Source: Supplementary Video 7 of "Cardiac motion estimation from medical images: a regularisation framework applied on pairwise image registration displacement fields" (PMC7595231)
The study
The authors develop a computational step, added after image registration, that fits a smooth, cyclic model of motion to heart images, and test it on human adult, human fetal, chick embryo and zebrafish embryo hearts.

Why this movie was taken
It overlays ventricle outlines on high-frequency (50 MHz) ultrasound of a 4.5-day-old chick embryo, probably the case called chick1. No genotype or treatment is involved. Grey is the ultrasound signal, contrast-enhanced; several heartbeats were averaged into one and neighbouring planes synchronised. Red marks the ventricle. The same image plane appears in three panels: left, outline computed by the model (Consistency Correction); middle, computed with an extra registration between the end-diastolic and end-systolic segmentations (Additional Input); right, drawn by hand (Manual). The number above each panel is a frame count (1 to 31), probably covering one cardiac cycle; no real time is given. Scale bar 0.5 mm.

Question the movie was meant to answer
How do the computed ventricle outlines compare with the hand-drawn one, in position, shape and size, through the heartbeat?

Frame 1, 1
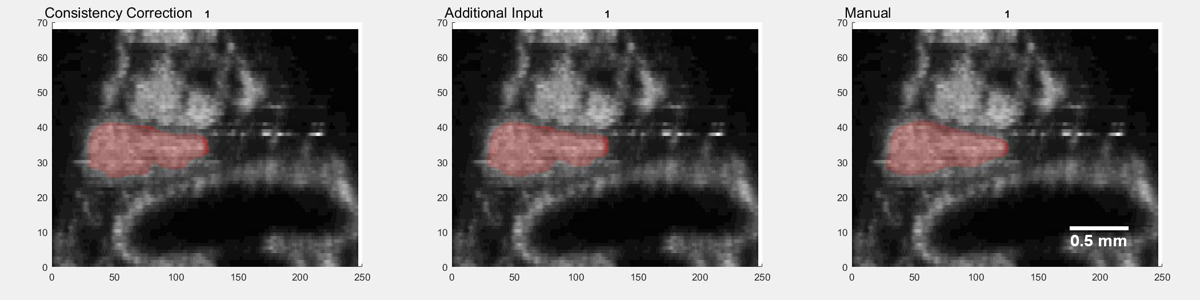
The system is the heart of a 4.5-day chick embryo, a looped muscular tube with two joined atria and a single ventricle not yet divided (PMC6889516). At this stage, known from other work, impulses arise at the inflow and atria, slow conduction through the atrioventricular canal lets the atria contract fully before the ventricle (PMC5715694), and calcium-driven shortening of the trabeculated ventricular myocardium then ejects blood into the outflow tract. Contracting canal and endocardial cushions, not mature valves, limit backflow. The movie asks whether motion computed from the ultrasound reproduces the hand-traced ventricle through this cycle.

The ventricle's section is about 1 mm long and 0.45 mm deep at its broad end, tapering toward the other. One frame cannot say whether it is filling, full or emptying. Its interior is bright probably because it holds moving blood: this kind of beat averaging raises the echo of blood and lowers that of tissue (PMC8298253). The bright masses beside it may therefore be blood-filled atrium or outflow, while the dark, echo-rimmed space on the opposite side is probably a fluid-filled cavity without circulating blood, outside the heart. The three outlines agree in position and length but not exactly: both computed ones differ slightly from the tracing, and from each other, along the wall facing the fluid-filled space. Agreement in one frame does not test the predicted contraction.

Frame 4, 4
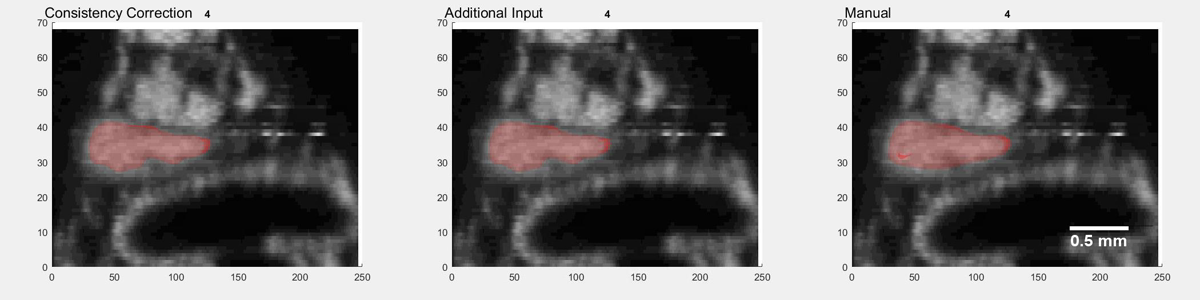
The ventricle is contracting. Its broad end narrows by about an eighth in all three outlines, mostly because the wall facing the fluid-filled space moves inward by about 0.06 mm, while the wall beside the bright chambers barely moves. The tapered end keeps its length but also thins, by 10–20%, and the section loses roughly 15% of its area in the computed outlines, less in the tracing. The inward movement is fastest at first and slows with each frame, so contraction was probably already under way at clock 1 and is now nearing its end. Underlying it is probably calcium-driven shortening of circumferential myocytes and trabeculae, with the opposite wall perhaps held by its neighbours. The grey band outside the moving wall widens from about 0.11 to 0.15 mm while its outer edge moves much less, as a thickening wall would, although motion through the plane could contribute. The neighbouring bright masses hardly change, so filling or ejection cannot be read from them.

Both computed outlines keep the notch in the moving wall and converge until they are nearly indistinguishable. The hand-drawn outline has a smoother edge and bulges briefly on the chamber side before returning, more likely tracing variability than wall motion.

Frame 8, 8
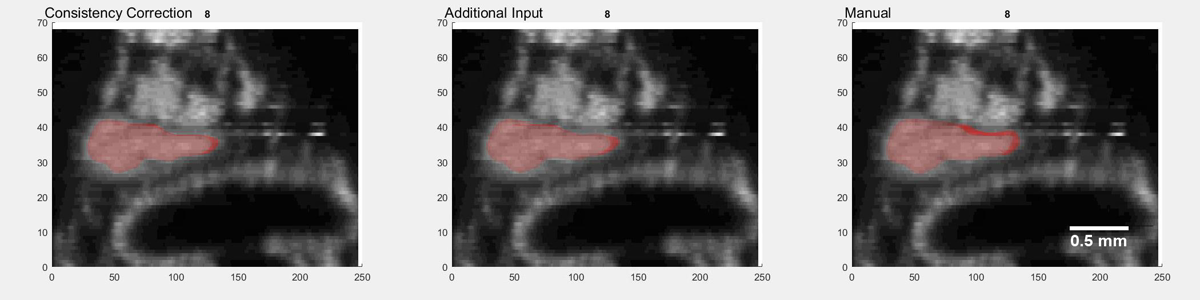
The ventricle passes its smallest section, at about clock 4–5, and begins to refill. The area then rises slowly, by about 6% from clock 4 to 8 in both computed outlines and more in the tracing. Most of the early gain is length: the tapered end extends by 0.07–0.09 mm, gradually and in all three outlines, while the broad end deepens by only about 0.02 mm in the computed outlines, as the chamber-side wall eases outward and the wall facing the fluid-filled space holds. The middle widens little. Relaxing myocardium with blood entering the narrow end first would behave this way; other work describes this ventricle staying contracted briefly and then relaxing slowly (PMC6889516). A crossing plane of the same heart (Supplementary Video 6) enlarges over the same frames, so twisting through the plane is not the main cause. The bright masses here barely change and no flow is measured.

All three outlines coincide more closely at clock 5 than at any earlier frame, as expected if tracking started from that hand-drawn, end-systolic contour. From there the notch in the wall facing the fluid-filled space appears in the manual outline too, so it is probably a real fold or trabecular ridge. By clock 8 the manual outline ends more bluntly, including extra cavity on the chamber side of the tip, where the edge is indistinct.

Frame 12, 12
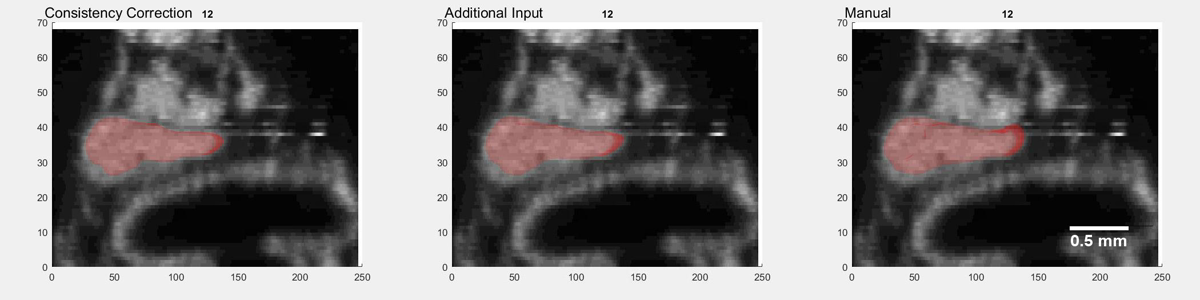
The ventricle is refilling steadily: its section grows by about 15% in all three outlines. The broad end deepens by about 0.05–0.07 mm in the computed outlines, as the wall facing the fluid-filled space moves outward by roughly 0.04 mm and the chamber-side wall by about 0.02 mm. The tapered end lengthens by another 0.035–0.05 mm and becomes fuller. Growth in every direction fits stretch of relaxing myocardium by incoming blood better than a twist, and a crossing plane of the same heart (Supplementary Video 6) enlarges over the same frames. The neighbouring masses in this plane give no clear sign of emptying, so the source of the blood is not shown.

A dark patch that lay at the notch now sits just inside the outlines, as if the wall had moved outward past a trabecula or fold, though that identity is a guess.

The manual tip switches from blunt to pointed and back between adjacent frames, too abruptly for wall motion in an averaged beat, so this is tracing variability. The computed outlines keep a smooth, slimmer tip, still nearly identical to each other.

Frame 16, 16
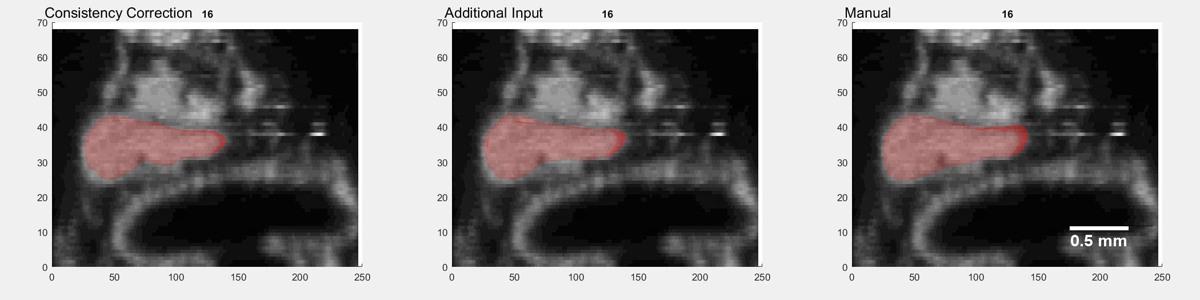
The ventricle keeps filling: its broad end deepens by about 0.065–0.075 mm, roughly 15%, mainly through gradual outward movement of the wall facing the fluid-filled space. The chamber-side wall moves outward only about 0.02 mm and the tapered end lengthens little, and all three outlines share the expansion, which adds about 15% to the section's area. The grey band outside the moving wall thins from about 0.15 to 0.1 mm while its outer edge stays nearly still, as relaxed myocardium would when stretched by incoming blood, although rotation through the plane could mimic this. The neighbouring bright masses give no clear sign of emptying.

This is the same wall that moved inward early on, so refilling is now reversing that contraction, first in the tapered end and then at the broad end.

The dark patch holds its position as the wall beyond it moves out, which fits a trabecula or infolded ridge. The hand-drawn edge now passes smoothly around it, while the Consistency Correction outline keeps a notch. The manual tip remains fuller than both computed tips.

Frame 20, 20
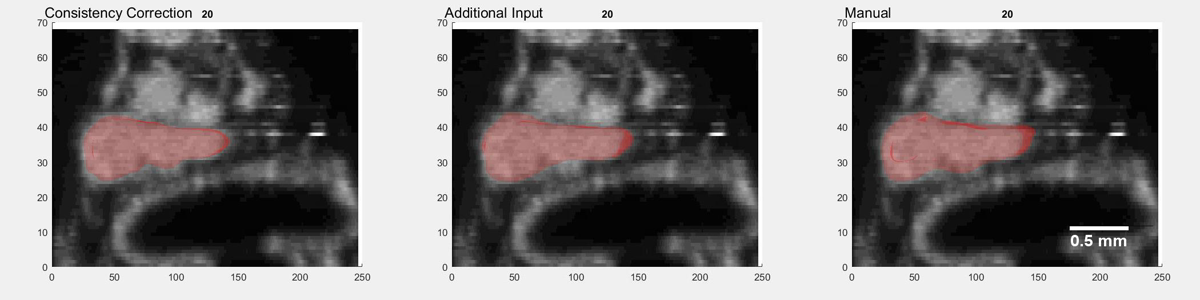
The ventricle is in its last phase of filling. The broad end nearly stops deepening, but the middle and tapered parts keep widening, so the section still gains about 8% in Consistency Correction and 11–14% in the other two outlines, with the rise flattening toward clock 20. The tapered end lengthens by about 0.07 mm in the manual and Additional Input outlines but only about 0.02 mm in Consistency Correction. A relaxed chamber near its filling limit would behave this way, with blood spreading into the middle and narrow end. The bright masses in this plane barely change, but in a crossing plane of the same heart (Supplementary Video 6) a bright mass beside the ventricle, probably atrium, shrinks by about a third over these frames. That fits atrial contraction adding blood late in filling. The dark patch becomes fainter, perhaps because a trabecula or fold is leaving the plane.

The two computed outlines no longer match as closely. Additional Input now has a longer, blunter tip, closer to the manual one, but it excludes a blood-like echo under the middle of the chamber that Consistency Correction and the manual outline include at clock 20. The extra registration therefore seems to help at the tip but not clearly along that wall.

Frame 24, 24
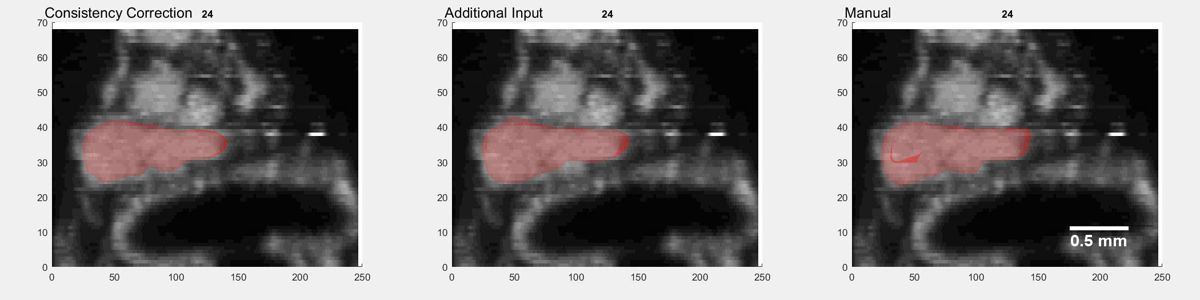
The ventricle reaches its largest section at about clock 20–22 and starts to shrink. The wall beside the bright chambers, nearly still until now, moves inward at the broad end by about 0.05 mm in the manual outline and 0.04 mm in both computed ones. The opposite wall edges outward by 0.01–0.03 mm, so the broad end loses only about 5% of its depth, and the section as a whole shifts slightly toward the fluid-filled space. This mixture fits the onset of contraction combined with a small displacement or twist of the heart. A grey band appears between the ventricle and the larger bright mass, as early thickening of contracting myocardium would produce, though displacement could open it too. The tapered tip draws back by 0.02–0.035 mm in all three outlines. The bright masses separate a little more distinctly without clear filling or emptying.

The manual tracing repeatedly includes and excludes the echo pocket under the middle of the chamber, so that border is ambiguous and Additional Input's exclusion of it is not clearly an error. Both computed outlines follow the chamber-side shift more smoothly and slightly less fully than the tracing.

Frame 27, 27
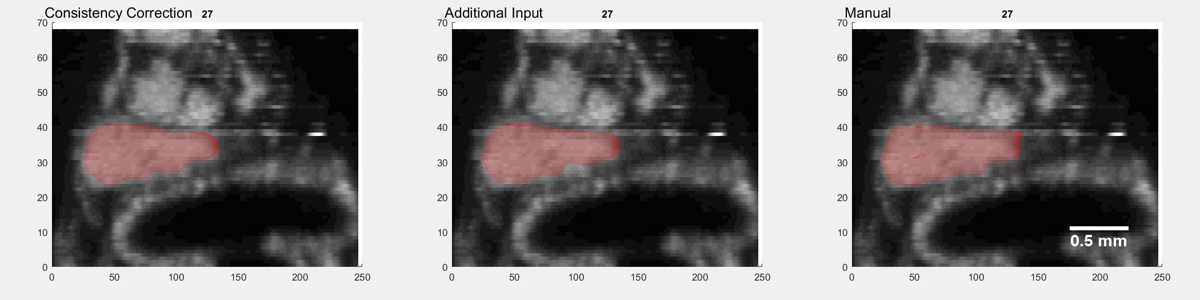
The ventricle is contracting, mainly along its length. Its tapered end draws back by about 0.07–0.09 mm in all three outlines, steadily in both computed versions, and the section loses 3–6% of its area. The wall beside the bright chambers moves inward by another 0.03 mm or so at the broad end. The opposite wall is nearly still there but moves outward by about 0.04 mm at the middle, so the chamber also shifts toward the fluid-filled space and its middle does not narrow. Early shortening of myocytes, with a displacement or twist of the whole heart, would give this pattern. Twisting alone is unlikely: in a crossing plane of the same heart (Supplementary Video 6) the ventricle shrinks by about a fifth over these frames while the atrium-like mass beside it enlarges. In this plane neither bright mass shows clear filling or emptying. The dark patch lies well inside the cavity as a slanted streak, perhaps a trabecula.

Both computed outlines follow this smoothly. The manual tip briefly gains a spur, and the edge facing the fluid-filled space a deep bay, which are tracing variability. Additional Input still excludes the ambiguous pocket under the middle.

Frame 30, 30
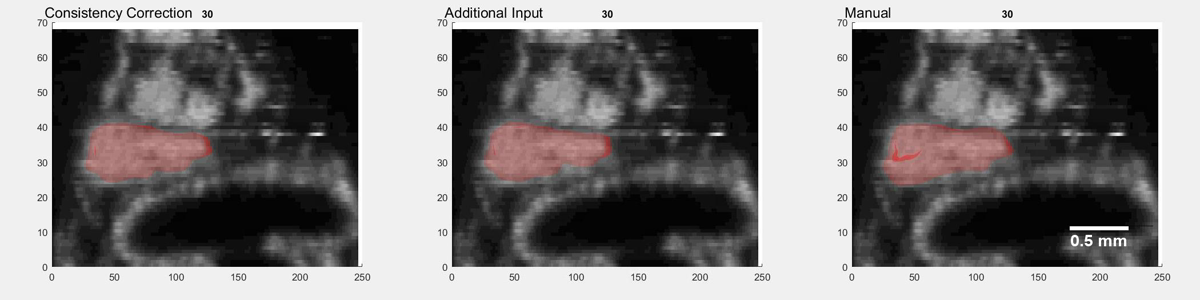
The ventricle keeps contracting, and faster: its section loses about 10% of its area in all three outlines. Its tapered end draws back by another 0.07 mm in both computed outlines and about 0.09 mm in the manual one, steadily across the interval, while the broad end loses 3–5% of its depth in the computed outlines and holds in the tracing. Myocytes and trabeculae shortening along the chamber could do this. The bright masses in this plane still show no clear change in filling, but a crossing plane of the same heart (Supplementary Video 6) shows the ventricle shrinking as the atrium-like mass enlarges, so twisting alone does not explain it.

This withdrawal has undone most of the earlier lengthening, as a repeating beat requires. If the movie spans one cycle, the inward wall movement at clock 4 is the later part of this same contraction, so the first frame was well past maximal filling.

The manual surface again shows a curved internal edge in the broad end, now more prominent, with no matching echo border. It is probably a fold in the three-dimensional tracing rather than new tissue. The computed outlines remain smoother and agree closely at the tip.

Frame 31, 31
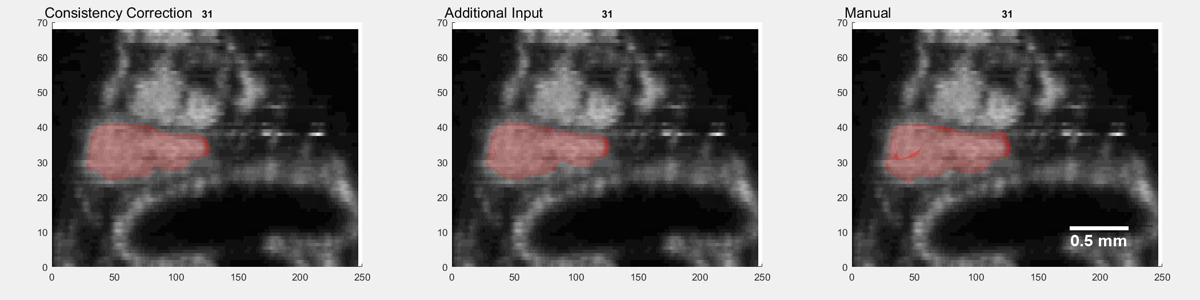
The ventricle is still contracting: in this single step its section loses about 5% of its area and its broad end 3–4% of its depth in the computed outlines. The wall facing the fluid-filled space, nearly still or drifting outward since clock 24, now moves inward by about 0.02 mm in both computed outlines and 0.05 mm in the tracing. This is the wall that moved at clock 1–4, so the end of the movie leads naturally into its beginning. The tip hardly withdraws further. The dark patch stays in place, and the bright masses neither fill nor empty visibly. The manual edge also leaves a small spur there, so part of its larger jump is probably tracing variability.

Overall, the ventricle's section empties from about clock 21 through the end of the movie to clock 5, by 35% in Consistency Correction, 39% in Additional Input and about 43% in the tracing, and refills from clock 5 to about clock 21. Both computed outlines follow that cycle more smoothly than the tracing, agree with it in position and general size, and differ mainly at the tip, the indistinct wall facing the fluid-filled space and the extent of maximal filling. Some displacement or twisting accompanies the contraction, but outflow itself is not measured.

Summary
The 4.5-day chick heart has two joined atria and one undivided ventricle (PMC6889516). From other work, slow atrioventricular conduction lets the atria contract before the ventricle (PMC5715694), and the contracting canal and cushions limit backflow. If the movie spans one cycle, as the close match between its end and start suggests, it opens late in ventricular contraction. The wall facing the fluid-filled space moves inward, ever more slowly, until the section is smallest at about clock 4–5. Refilling follows: the tapered end lengthens first (clock 8), then the broad end deepens (clock 12–16), then the middle widens (clock 20). The section is largest at about clock 20–22, with its tip 0.17–0.24 mm farther out than at the start. Contraction then begins with withdrawal of the tip and inward movement of the chamber-side wall (clock 24–30), and the wall facing the fluid-filled space joins in at clock 31. From largest to smallest, the section loses 35–43% of its area, depending on the outline. The bright masses in this plane show no clear reciprocal change. A crossing plane of the same heart (Supplementary Video 6) does: an atrium-like mass shrinks as the ventricle completes filling and enlarges as it contracts, so twisting alone cannot explain the change. For comparison, the ventricular ejection fraction by volume at this stage is about 0.59 (PMC6889516).

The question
The movie answers this largely for one plane. Both computed outlines follow the manual ventricle's position, shape and timing throughout, overlapping it by about 0.91–0.99 (Dice, where 1 is identity). They coincide best at clock 5, probably where tracking started, and less exactly at clock 1. Size differs most during filling, when both are usually smaller than the tracing. At clock 20 Consistency Correction is about 13% smaller and Additional Input about 7%. The computed area reductions are 35% and 39%, against about 43% by hand. Additional Input lies closer to the manual tip at clock 20, but excludes an echo pocket under the middle where the tracing itself is inconsistent. Computed motion is smoother, whereas manual edges jump, as at clock 25 and 31. One plane, with an irregular tracing as reference, cannot rank the methods or establish volume accuracy.

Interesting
First, opposite walls move at different times: the wall facing the fluid-filled space at clock 1–4, 12–16 and 31, the chamber-side wall mainly at clock 22–27, when the opposite wall drifts outward. The whole section shifts slightly at that time, so displacement contributes; regional contraction or tethering by neighbouring chambers may too. I am fairly sure of the movement, unsure of its cause. Three-dimensional strain mapping with calcium imaging would separate these.

Second, the tapered end leads the broad end in both directions: it lengthens before the broad end deepens, and withdraws before the broad end narrows. It is half withdrawn by about clock 27, whereas the broad end is half narrowed only by about clock 31. Sequential activation, blood redistribution or displacement could produce this. Confidence is moderate for the order, low for the cause; optical voltage mapping and simultaneous Doppler flow would test it.

Third, a dark patch keeps its place as the wall moves out (clock 12–16), fades at clock 20–24, and lies well inside the cavity at clock 27. It may be a trabecula or fold crossing the plane. Confidence is low; tracking it through adjacent planes and matching histology would identify it.

